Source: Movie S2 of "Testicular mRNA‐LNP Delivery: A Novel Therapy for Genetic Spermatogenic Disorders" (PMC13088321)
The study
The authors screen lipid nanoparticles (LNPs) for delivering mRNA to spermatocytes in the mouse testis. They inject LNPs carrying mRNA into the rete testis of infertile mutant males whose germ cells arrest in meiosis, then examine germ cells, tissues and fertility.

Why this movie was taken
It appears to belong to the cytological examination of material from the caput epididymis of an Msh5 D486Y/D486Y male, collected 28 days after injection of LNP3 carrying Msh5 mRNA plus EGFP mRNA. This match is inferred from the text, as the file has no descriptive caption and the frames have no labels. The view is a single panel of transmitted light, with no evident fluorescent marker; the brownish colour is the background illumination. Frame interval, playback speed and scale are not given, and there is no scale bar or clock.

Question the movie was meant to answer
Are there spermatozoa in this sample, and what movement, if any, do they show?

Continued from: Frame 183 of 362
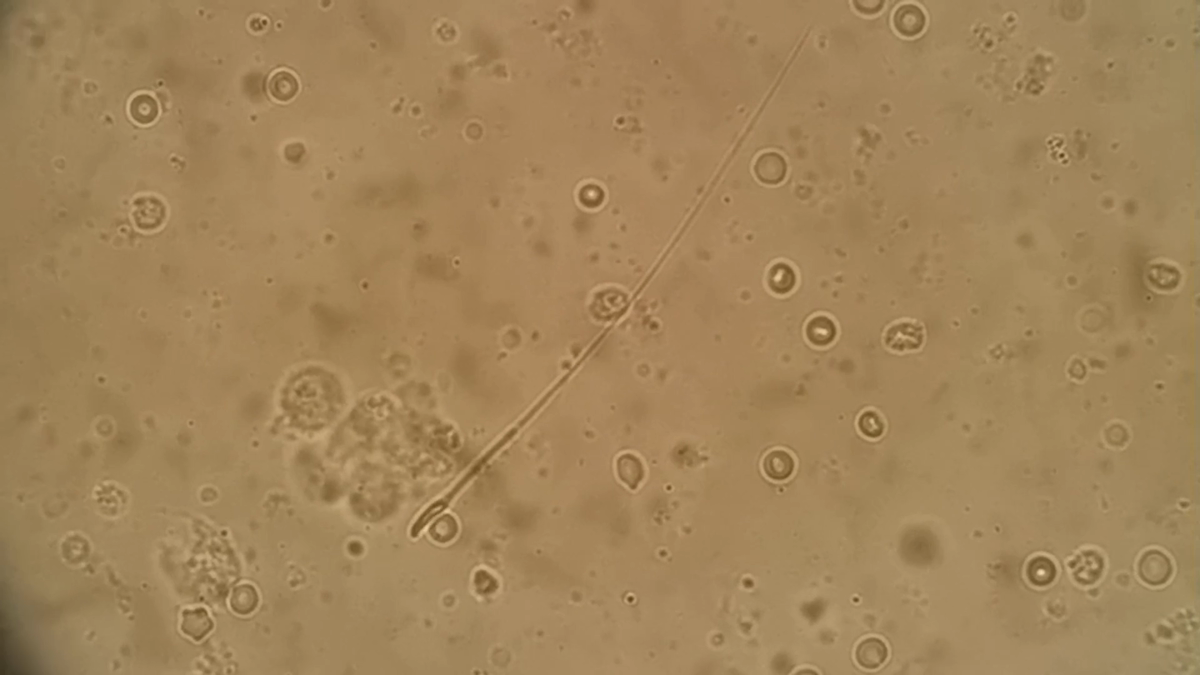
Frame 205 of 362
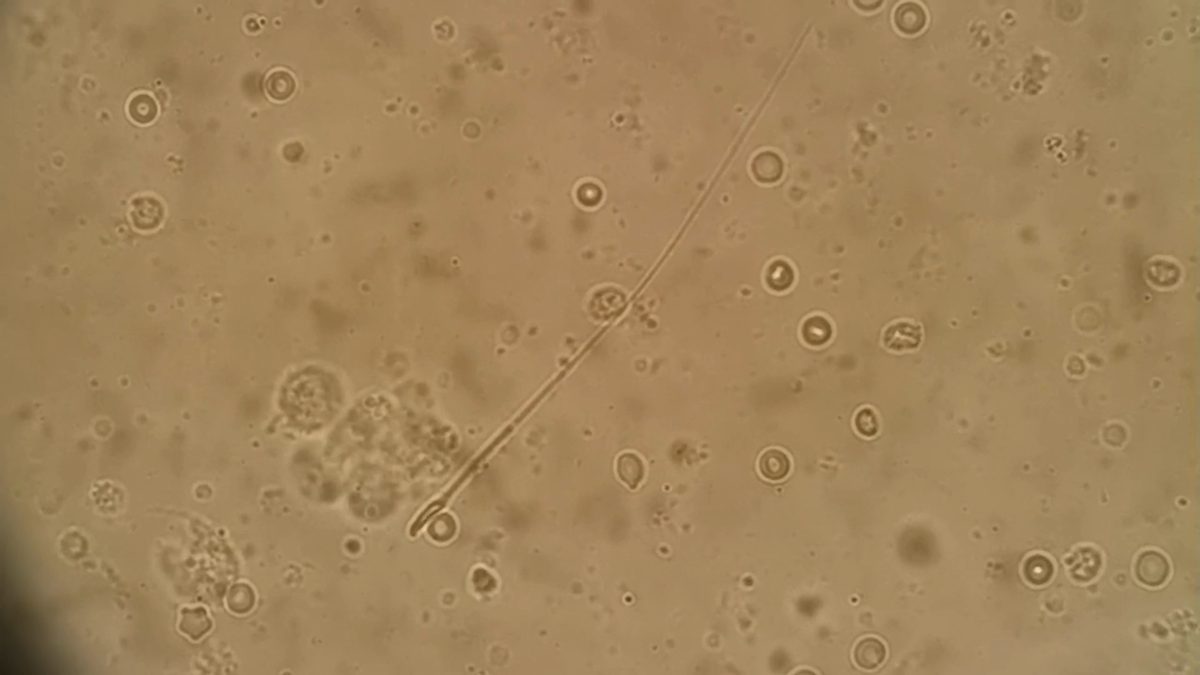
The spermatozoon stays in place and makes only brief, partial movements. Twice the head's pale centre narrows for a frame or two, each time with a slightly deeper bow past the crossed cell, and otherwise the head is open and the tail keeps its line. The coupling seen in the larger twitches thus persists at small size, which fits weak, intermittent dynein pulls or passive rocking about the pinned point.

The surrounding cells show why the sperm does not travel with the fluid. Round, probable red blood cells on the tail's far side slide slowly toward it, while the head, its disc and the crossed cell keep station with distant cells that seem fixed. The particles that had overlain the proximal tail now lie on the clump's side, so they passed over or under it instead of sticking.

Adhesion could explain the lack of progress, but a sperm held in this way can still beat if its axoneme has ATP and active dyneins. The small movements suggest little motor activity, or contact along much of its length.

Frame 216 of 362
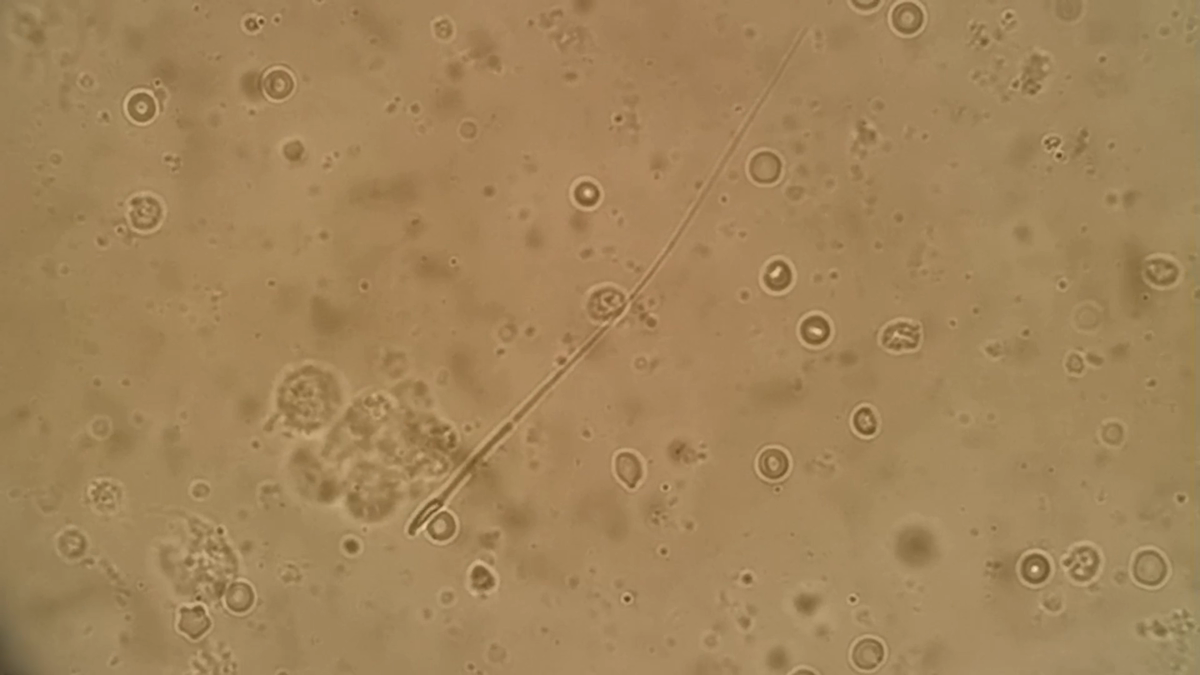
The spermatozoon remains quiet, with no roll or progress and only slight flexing of the tail. The head stays against its disc with the same pale-centred outline, and the flagellum keeps its line over the crossed cell. The small movements of the tail are no longer clearly tied to changes in the head, so they need no dynein activity to explain them.

Some loose discs, mainly on the far side, shift slightly toward the tail, while the head, its disc and the granular clump shift little, if at all. That fits loose cells carried by faint fluid drift past an attached group. Another quiet interval fits an axoneme that produces force only intermittently, if at all. It does not show whether the cell is immature, low in ATP or stuck along its tail, and stillness over a short stretch does not mean that it is dead.

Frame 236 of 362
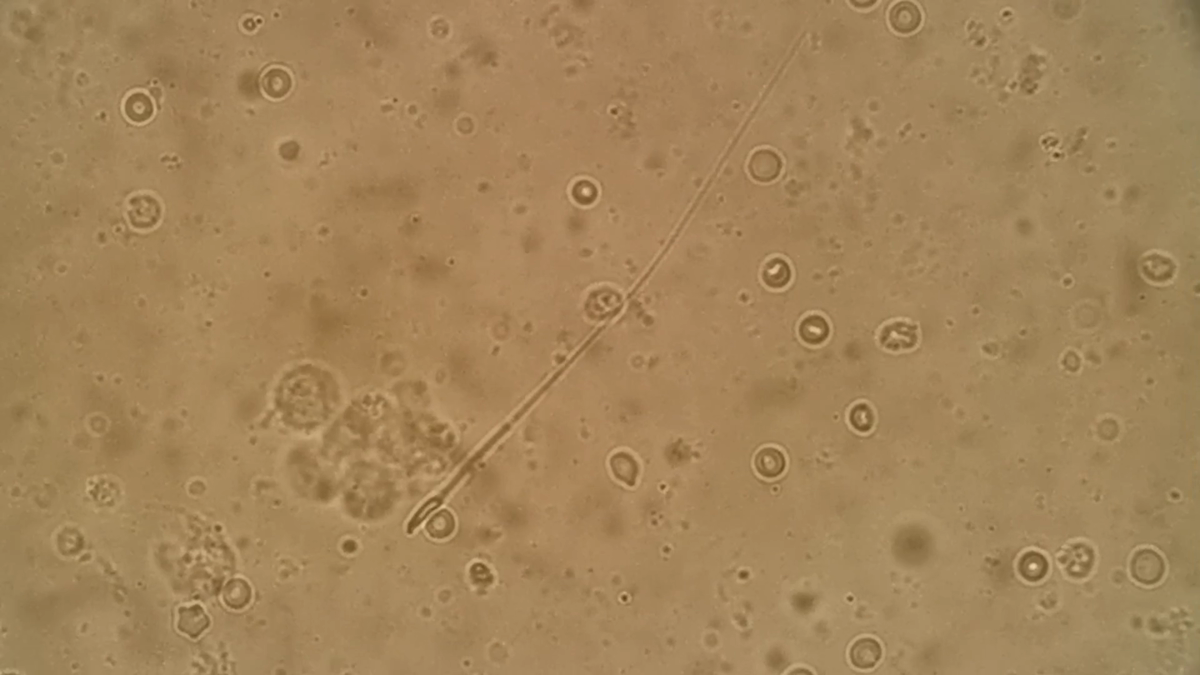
The spermatozoon stays quiet: the head keeps its pale-centred outline against the same disc, apart from one very brief partial narrowing, and the flagellum runs in the same nearly straight line over the crossed cell to its fine tip. No travelling bend appears.

Most of the shift between the first and last frames is shared by the head, its disc, the crossed cell and the loose discs, which fits movement of the camera view. Only a slight further creep of some far-side discs is left, so fluid drift is weak here.

With little flow acting on it, a nearly straight tail with an open head is probably the resting shape of this sperm in this sample. The earlier twitches departed from that shape and returned to it, as an elastic tail briefly bent by weak dynein sliding would do. The present stillness therefore fits a pause between twitches as well as a loss of activity, and cannot tell them apart.

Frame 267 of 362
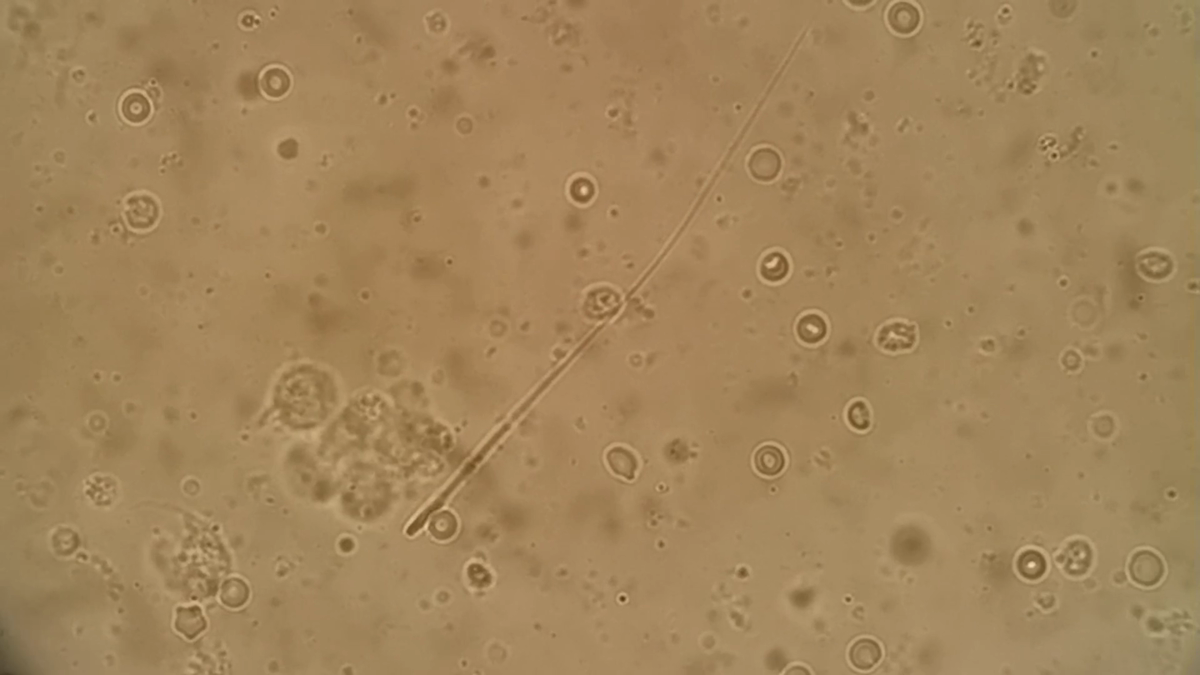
The spermatozoon breaks its quiet spell with its longest head roll so far, and this time the head end itself shifts. The head turns narrow and dark within a few frames, stays so for about fourteen frames, reopens, and turns narrow again near the end. As the first roll begins, the head and the disc touching it slide together sideways, away from the clump, by more than a tenth of a red-cell width, and a little toward the tail. Loose cells and the clump hardly move, so a gust of fluid is a poor explanation.

The tail's middle flattens against the crossed cell, which stays in place, so the tail is probably levering about that contact. At the end, as the second roll begins, a shallow bow forms just past the crossed cell while the fine tip swings back toward the clump's side.

A force arising within the sperm fits best, most likely dynein sliding that bends the tail partly out of plane, turns the flat head and pushes the head end aside. Sudden release of a sticky contact could also shift it. The disc moves with the head, so the two are probably stuck together, and there is still no swimming.

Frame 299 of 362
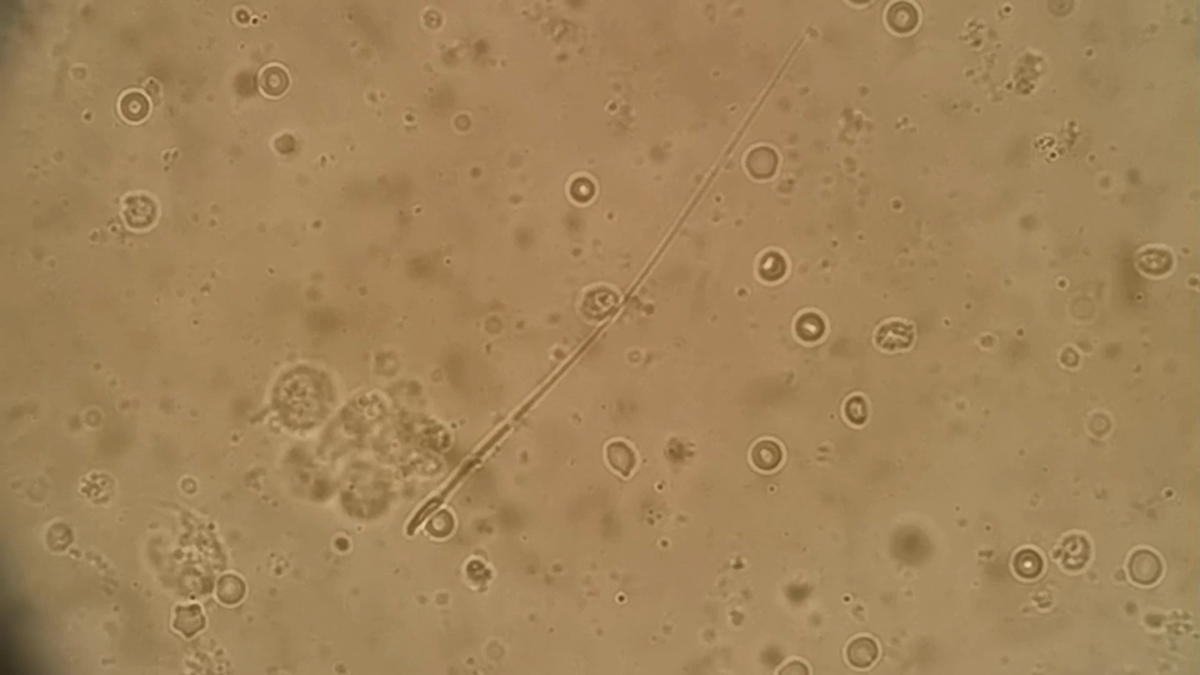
The spermatozoon now shows its clearest sign of an active bend: the shallow bow just past the crossed cell moves on toward the tip within about eight frames. It starts in the near part of the distal tail, and its crest then lies progressively further out until the fine tip is displaced. The head stays narrow and dark meanwhile, reopens in steps, and is fully pale-centred well before the end. A bend that travels from the head side to the tip is what coordinated dynein sliding produces, since motors switch on in sequence along the doublets.

The head and its attached disc reach their furthest point, about a fifth of a red-cell width to the side of where they began, and then return about halfway. Loose cells and the clump barely shift during the bend, so flow does not explain it. A passive tail tugged at its head end would also respond later toward the tip, so one such bend does not prove dynein activity, but it makes weak twitching the better reading. The bend is shallow, is not repeated as a beat, and moves the sperm nowhere.

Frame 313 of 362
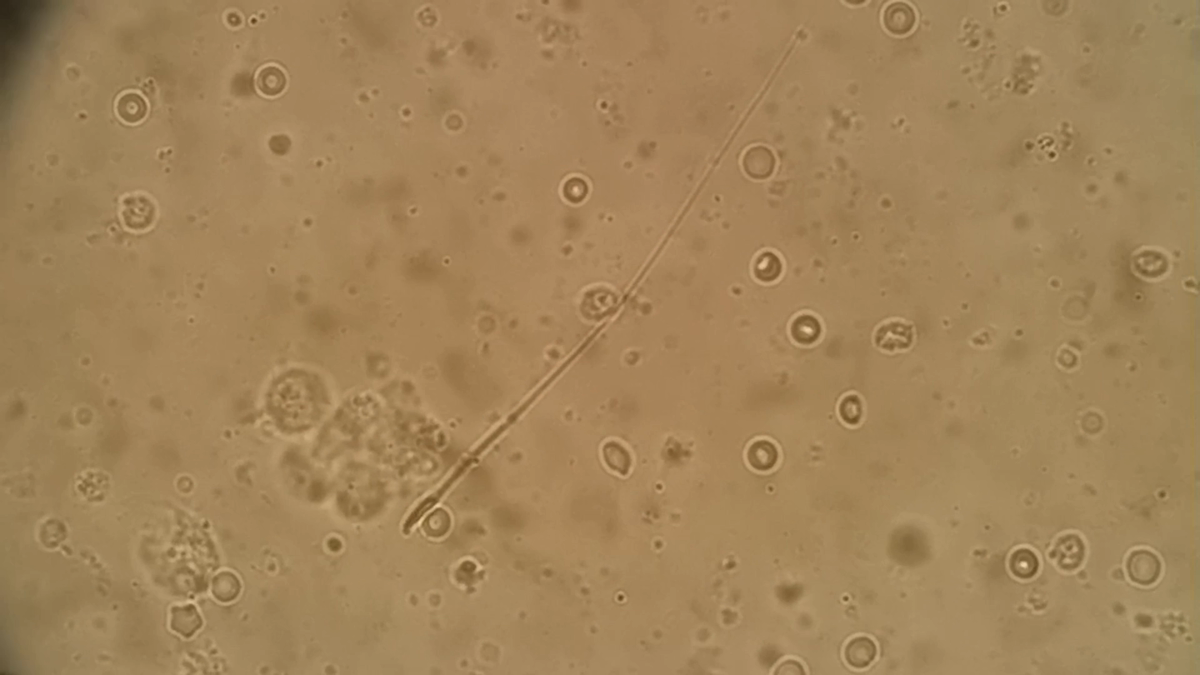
The spermatozoon is nudged by the fluid and settles back toward its former position, but its head does not roll. Midway through, loose discs and the granular clump all step the same way within a few frames, toward the clump's side, and the head and its disc move back with them. The crossed cell stays where it was. The head keeps its pale-centred profile throughout, narrowing only slightly around the nudge.

The tail re-forms its usual bow around and just past the crossed cell and flickers there. Because the head end had been displaced and now returns, that curve can be restored passively, by elastic recoil and the push of the fluid, without dynein sliding.

This makes a useful natural comparison. A real disturbance shifts the sperm sideways and flexes it a little, yet does not turn the head dark, whereas the earlier rolls came while loose cells were still. That strengthens the case that those rolls arose in the sperm itself. It still does not show a sustained beat.

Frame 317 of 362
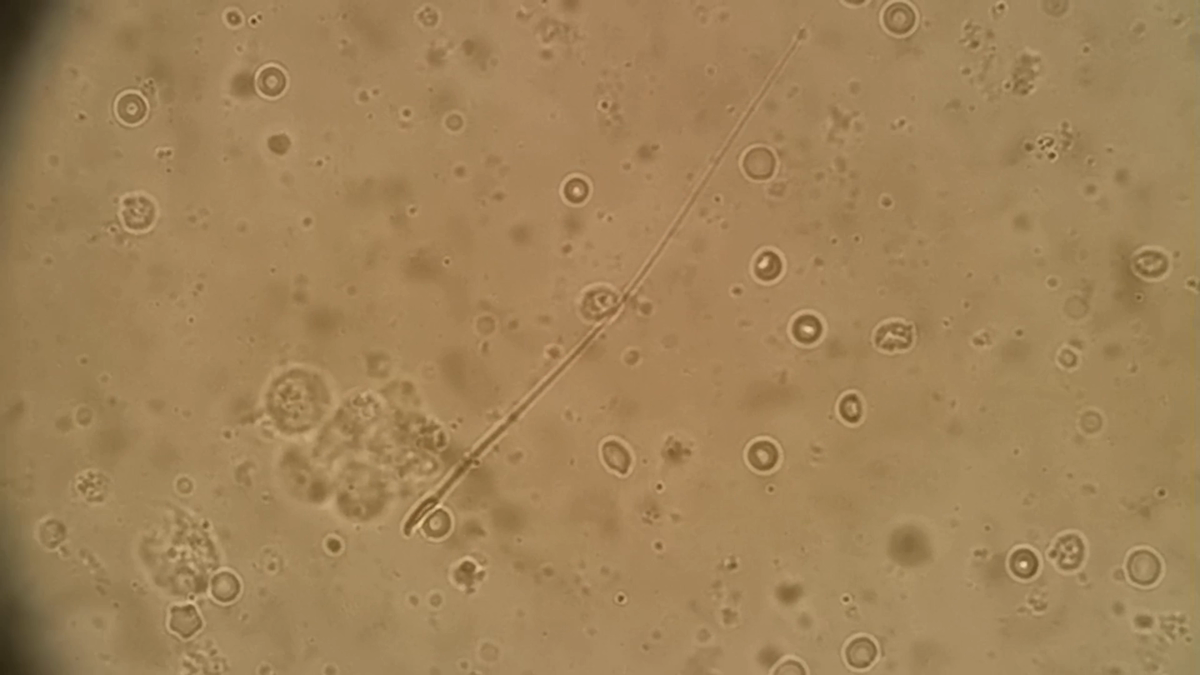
The spermatozoon does not visibly change its state over these few frames. Its head stays pale-centred against the same disc from start to finish, and the flagellum keeps its slight bow at the crossed cell, flickering a little deeper and back, out to the fine tip. The neighbouring cells hold their places.

With the fluid quiet again, the sperm shows no roll and no travelling bend. The small flicker is no larger than those seen in earlier quiet spells, and thermal jostling or a weak dynein pull could equally produce it.

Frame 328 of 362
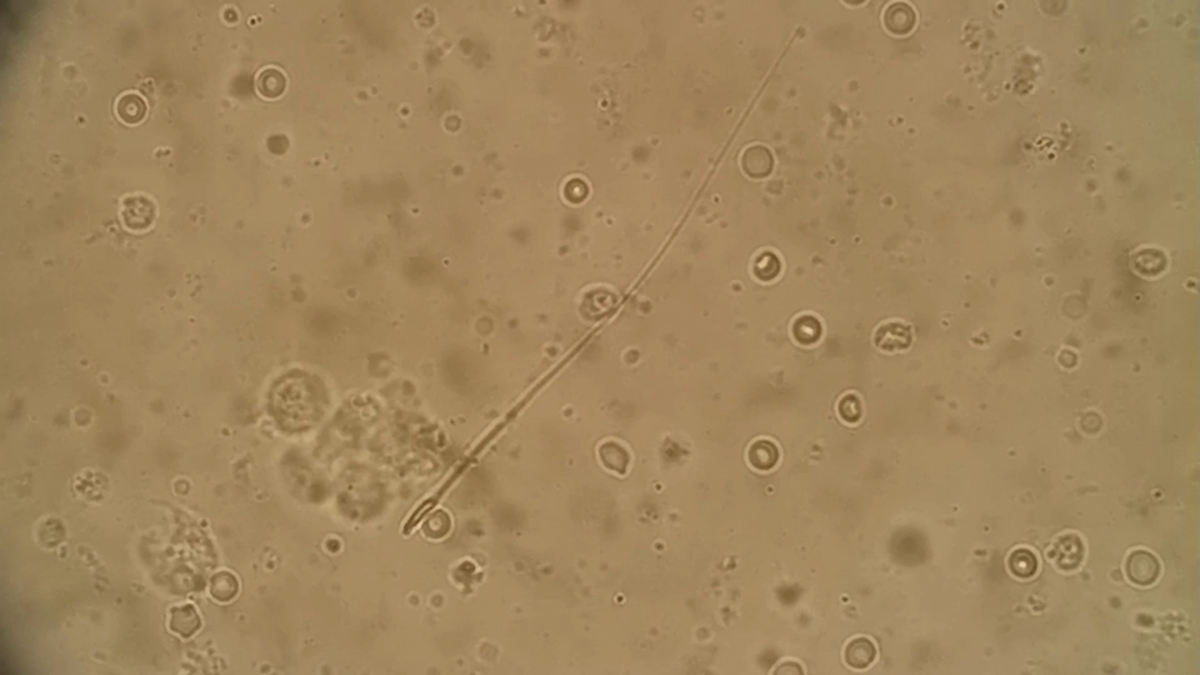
The spermatozoon flexes its tail again, and the head follows weakly. Just past the crossed cell the flagellum bows further from the clump's side, and the head's pale centre narrows slightly. Both ease for a few frames, and the bow deepens again at the end. Nearby discs hold still or shift slightly the other way, so camera drift does not explain it.

The coupling is the one seen in the larger twitches, at reduced size: more bow past the crossed cell goes with a narrower head. It fits small, partly out-of-plane bends of a flagellum pinned at that cell, either from weak dynein sliding or from passive rocking. The head never turns fully dark, no bend travels to the tip, and the head does not leave its disc, so this is at most feeble, non-progressive movement.

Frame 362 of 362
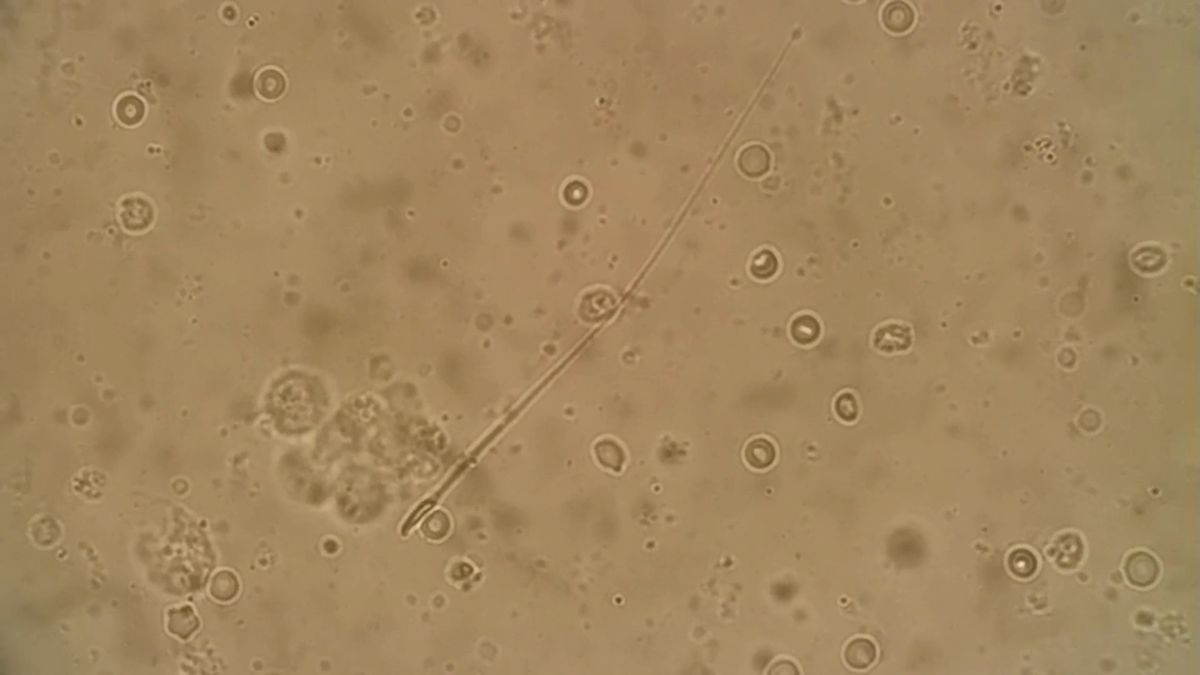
The spermatozoon ends the movie in place, after one more small flex that eases. Early in this stretch the bow past the crossed cell peaks while the head narrows partly; the head then reopens, and the tail straightens briefly and ends slightly flatter than it began. Loose discs on the far side keep creeping toward the tail, while the head, its disc and the clump barely move, so drift or elastic recoil could account for the final straightening.

Over the whole movie the head returns to within about a tenth of a red-cell width of its starting place, while some loose discs slide more than a full red-cell width past it, so the sperm is held and does not swim. It was not fully still, however. The head rolled clearly several times, usually together with a bow past the crossed cell, and once a shallow bend moved out to the tip. Weak, irregular twitching powered by dyneins is the best reading, though passive rocking of a pinned tail is not excluded.

The clip thus supports a spermatozoon with a long, intact flagellum, which in an Msh5 mutant would fit meiosis having been completed after treatment. It shows no progressive motility, and it cannot separate caput immaturity, low ATP or adhesion, or show fertilising ability.

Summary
The system is a sperm flagellum lying among other cells. Dyneins slide the axoneme's microtubule doublets, using ATP from midpiece mitochondria and glycolysis, and a working tail sends bends toward its tip. Timing is in frames, as no interval is given. Frame 1 shows one spermatozoon with a narrow head and a long, intact flagellum, beside granular cells and probable red blood cells. Its head turned to a narrow, dark profile near frames 11-16, 83-91, 123-129, 134-141, 242-255 and 265-277, and reopened each time. In the first four rolls the tail bowed by up to about a quarter of a red-cell width just past the cell it crosses, which seems to pin it. In the last two the head end also shifted sideways with its disc, and from about 266 to 274 a shallow bend moved out to the tip. Frames 160-178 and 206-236 were mostly quiet. Loose discs hardly moved during the rolls, but crept steadily past the sperm over the movie. A held cell that twitches weakly and irregularly in faint fluid drift explains this best.

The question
The movie answers partly. It clearly shows one spermatozoon, with head, thicker proximal tail and long flagellum visible throughout. Progressive motility is absent: the head ends within about a tenth of a red-cell width of its starting place, still against the same disc. Weak, non-progressive twitching is probable. Head profile and tail bow changed together through frames 1-236, fluid did not drive the rolls, and a fluid nudge near frame 305 caused no roll. It is not proven, because there is no steady rhythm, only one bend clearly travelled, and a pinned tail can be rocked passively. Little movement would be normal here, as released mouse caput sperm are immotile, with motility machinery assembled but inhibited (PMC8549708). The movie does not separate immaturity, low ATP or adhesion, and one sperm gives no count. Nor can it show that Msh5 mRNA produced the sperm; that needs confirmed sample identity, untreated mutant controls and genotyping.

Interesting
1. The proximal tail is thicker for about a sixth of its length (clear in frames 183 and 299), then steps down. This probably marks the annulus, suggesting normal midpiece assembly after rescue. Confidence is moderate. Septin staining, a mitochondrial dye and electron microscopy would test it.

2. Granular round cells cluster beside the sperm throughout. They could be germ cells shed after meiotic arrest, which would mean that rescue was patchy, or leukocytes or epithelial cells. Confidence in any one identity is low. Staining for DNA, a germ-cell marker such as DDX4, and CD45 would separate them, with untreated mutants as controls.

3. No obvious cytoplasmic droplet bulges from the tail, although epididymal mouse sperm often carry one, moving from the neck toward the annulus as they mature. Mouse sperm without droplets activate their mitochondria poorly (PMC3796460), so its absence could contribute to the feeble movement. It may instead have been lost in preparation, or be hidden by focus. Confidence is low. Droplet frequency and motility in many rescued and wild-type caput sperm, prepared identically, would test this.

